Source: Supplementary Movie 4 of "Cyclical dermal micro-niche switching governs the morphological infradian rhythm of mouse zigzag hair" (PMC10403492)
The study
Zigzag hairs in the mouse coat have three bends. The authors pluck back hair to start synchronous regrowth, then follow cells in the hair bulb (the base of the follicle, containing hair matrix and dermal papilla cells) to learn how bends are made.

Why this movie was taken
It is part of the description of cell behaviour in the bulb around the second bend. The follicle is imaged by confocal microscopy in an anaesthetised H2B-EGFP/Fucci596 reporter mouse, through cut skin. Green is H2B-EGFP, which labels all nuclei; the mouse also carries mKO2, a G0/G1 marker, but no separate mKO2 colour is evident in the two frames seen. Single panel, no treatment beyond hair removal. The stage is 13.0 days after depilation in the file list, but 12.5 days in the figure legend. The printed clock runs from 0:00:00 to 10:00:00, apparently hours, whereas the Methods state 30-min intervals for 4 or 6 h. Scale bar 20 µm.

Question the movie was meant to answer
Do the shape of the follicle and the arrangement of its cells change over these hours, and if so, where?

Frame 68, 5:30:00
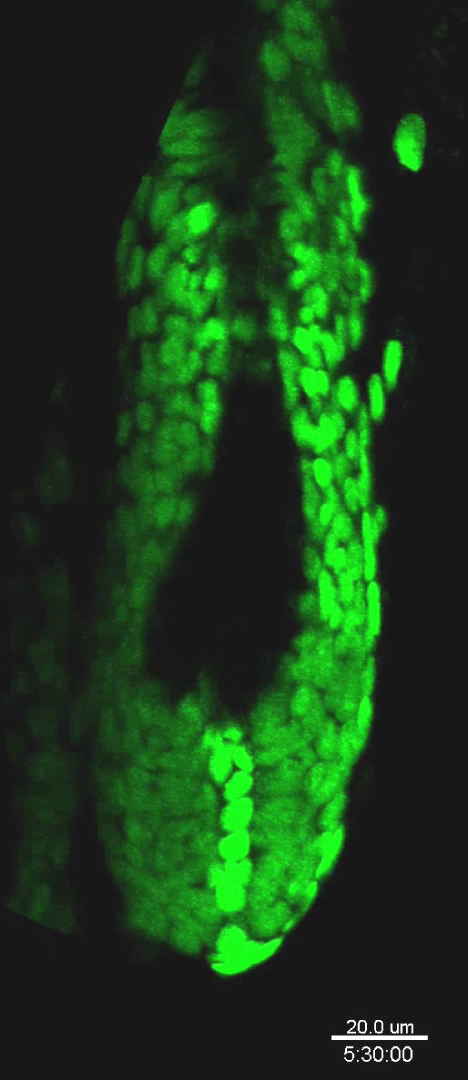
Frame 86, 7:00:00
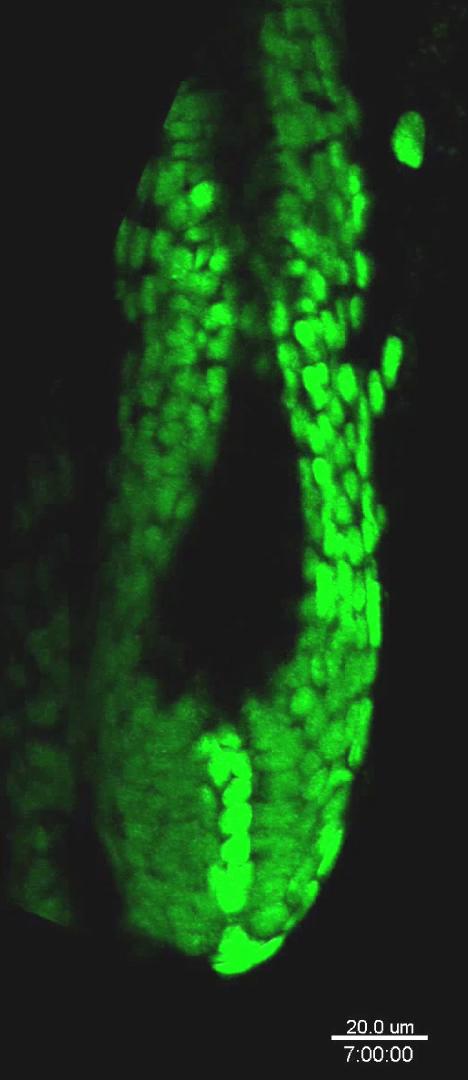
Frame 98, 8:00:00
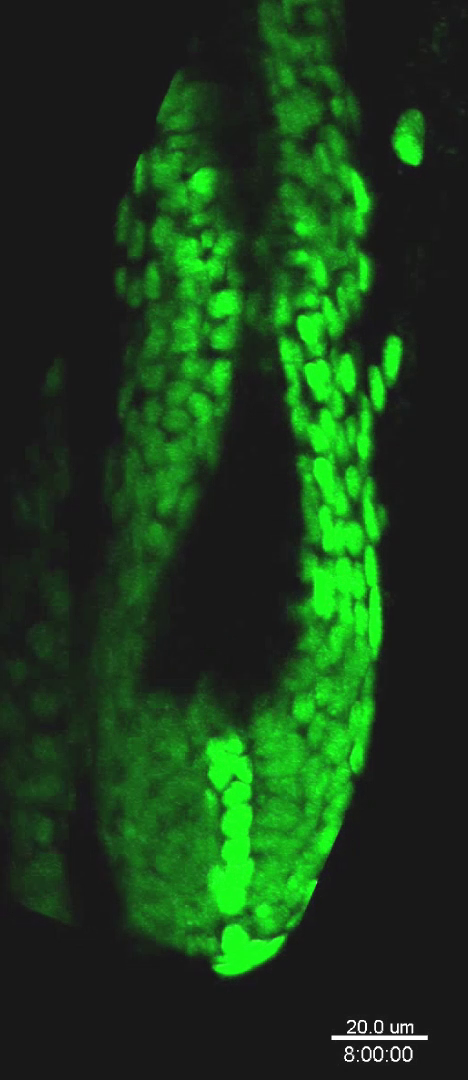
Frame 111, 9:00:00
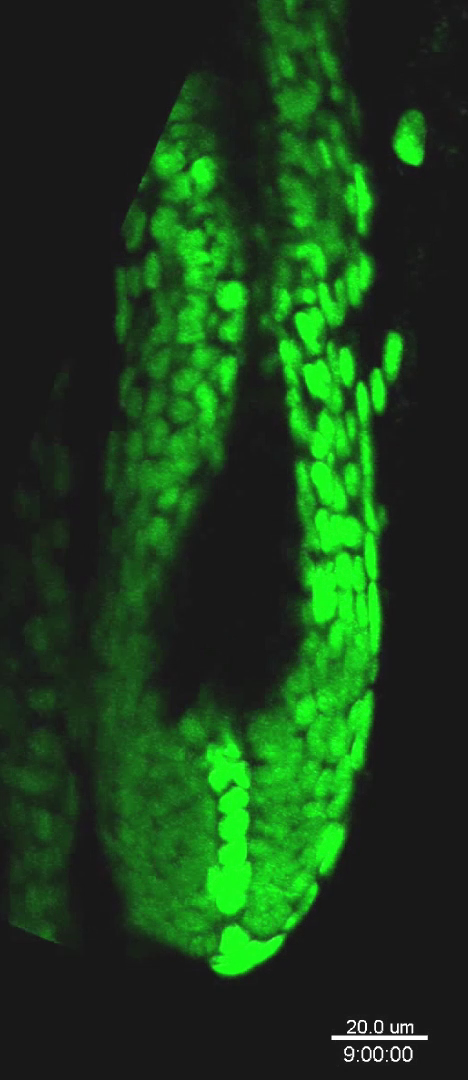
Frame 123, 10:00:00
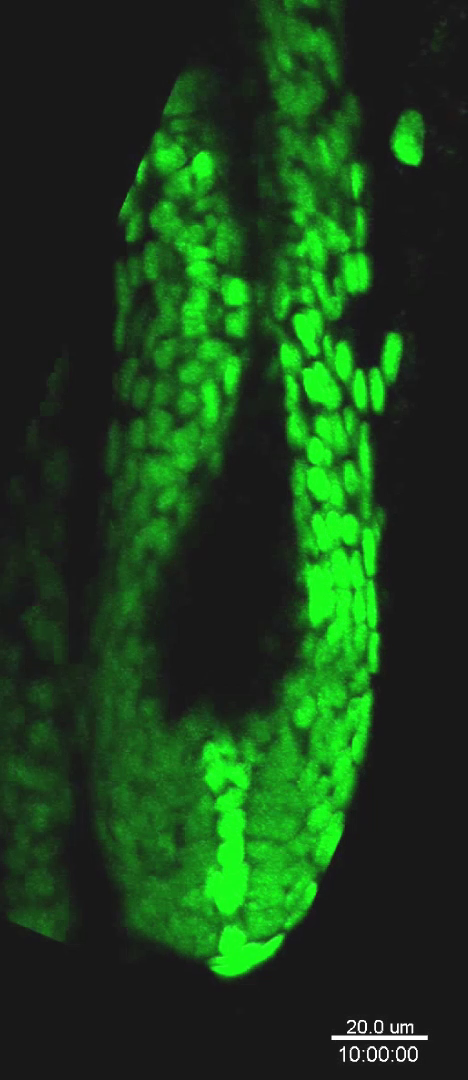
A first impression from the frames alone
One flank moves up beside the young shaft while the facing inner layer almost stands still. Seen: after 5:30, inner nuclei of the fainter flank rise steadily past the dark zone. Opposite, nuclei beside the shaft and outer-lying nuclei also rise, but inner nuclei facing the dark zone hardly move. The difference is therefore both between sides and between layers within one side. Inference: unequal advance or elongation of inner root sheath or shaft layers could load a bend. Rotation or a different cell layer being sectioned on each side could mimic it.

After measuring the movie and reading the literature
One wall of the hair root slides faster
In one filmed mouse hair root, cells in one wall climb about 2 micrometres an hour, while cells lining the opposite side of the young hair hardly move, although both walls move equally fast higher up.

What cannot be tested comes first: the file is one green plane of one follicle, without layer markers or depth, and no bend was followed. Cause and mechanism are therefore open.

A hair is made by cells that leave the bulb and climb in concentric layers: the future shaft in the middle, the inner root sheath around it. A bend needs some asymmetry, and the source paper proposes that the sheath thickens on one side and squeezes the young shaft. The first reader noticed that in Movie 4 one wall climbs while the opposite inner lining hardly moves.

That motion is in the pixels. I reduced the file to its 21 distinct images and followed 96 nuclei from 5.5 to 10 h. Beside the dark zone the left wall rose at a median 2.1 µm/h (26 nuclei) and the right at 0.75 (19 nuclei). There are exceptions: 4 of 26 left nuclei are no faster than the right median. The tip was steady, and planted shifts were recovered in the bright right lining.

Three corrections follow. Nothing begins at 5:30: the difference is 2.85 µm/h before and 2.70 after. Earlier, the right lining and the matrix were sinking. Nor is the lag peculiar to the right: all 5 innermost nuclei on each side move less than 0.8 µm/h. In Movie 3's near wall 11 of 12 outer nuclei rise faster than 1.1 µm/h and 4 of 5 inner ones do not exceed 0.33, although that bulb also moves as a whole. Allowing for distance from the dark zone, the left remains about 1 µm/h faster (39 nuclei). Third, above the dark zone both walls travel equally, so one side does not steadily outrun the other.

The faster wall is the one the authors mark as thickening, and their text says that population moves up. My own evidence on thickening is divided: a fixed threshold favours the left, a brightness-independent width shows both walls widening.

The preparation may explain much. The papilla string shortens by about 15%, and cells move at roughly a tenth of the rate implied by bend spacing (inference). Yet the paper also describes papilla compaction as normal before a bend. A stalled core with sheath creeping past, or an oblique cut through unlike layers, would look the same.

The deciding test is in the original z-stacks: layer-matched nuclei tracked in 3D in several follicles, compared with later bend direction.

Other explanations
These can coexist, so the figures do not sum to 100%.
1. Different layers or depths cut by an oblique plane, or slow rotation (about 40%). For: clipped oblique edges (frame 8), left wall brightens from 44 to 98 in 0-4 h, nuclei enter the right outer plane late, outermost right bin breaks the gradient. Against: the gradient exists inside each wall, the side effect survives adjustment for distance and height, and the relative rate is steady for 9 h.
2. Preparation effect: relaxing bulb or stalled growth under anaesthesia in cut skin (about 45%). For: tip to papilla top shortens from about 274 to 234 px (58 to 49 µm), floor of the dark zone drops, and 2-3 µm/h is about a tenth of the 21-25 µm/h implied by bend spacing of 1.5-1.8 mm per 3 days (inference). Against: bulb cells can truly be slower than the shaft; the paper reports compaction and downward movement of the papilla niche as normal before the bend (Fig. 3f); relaxation need not be one-sided.
3. Stage drift or tracking error (under 5%): tip and outside nuclei nearly still, planted shifts recovered.
4. Unequal advance loads the bend, as the first reader proposed (about 12%). For: a persistent side difference. Against: speeds equalise above the zone; no bend was followed; thickening is not clearly one-sided by my better measure.

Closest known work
PMC10403492 (opened): nearest. Same movie, same side; thickening and upward movement of one-sided inner root sheath. Left as new: speeds, the lagging lining on both sides, the constant side difference, equal speed above.
PMC10282778 (opened at passages): curly pig hair expression study; cites earlier work that curl comes from axial asymmetry in follicle differentiation. Same idea of sided follicles; no live cells, no speeds.
Search hits only, not opened: PMC8724054 (sheep wool curvature single-cell), PMC10341341 (Krt71 mutant curly mouse). Ten searches returned no per-layer or per-side cell speeds in a live anagen bulb; they cover titles and abstracts of open papers only.

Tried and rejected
Onset at 5:30: rejected. Inner lag unique to the right: rejected, 5 of 5 left inner nuclei also lag. Drift: rejected. Tracker blindness from saturation: rejected by planted shifts. One-sided thickening by my own measurement: seen with a fixed threshold but not with a brightness-independent width, so dropped. In-plane strain fits (axial about 4.5 %/h upper right, 8 %/h lower left) left aside because out-of-plane motion is open. Movie 3 side comparison impossible. Right outermost kymograph unreadable.

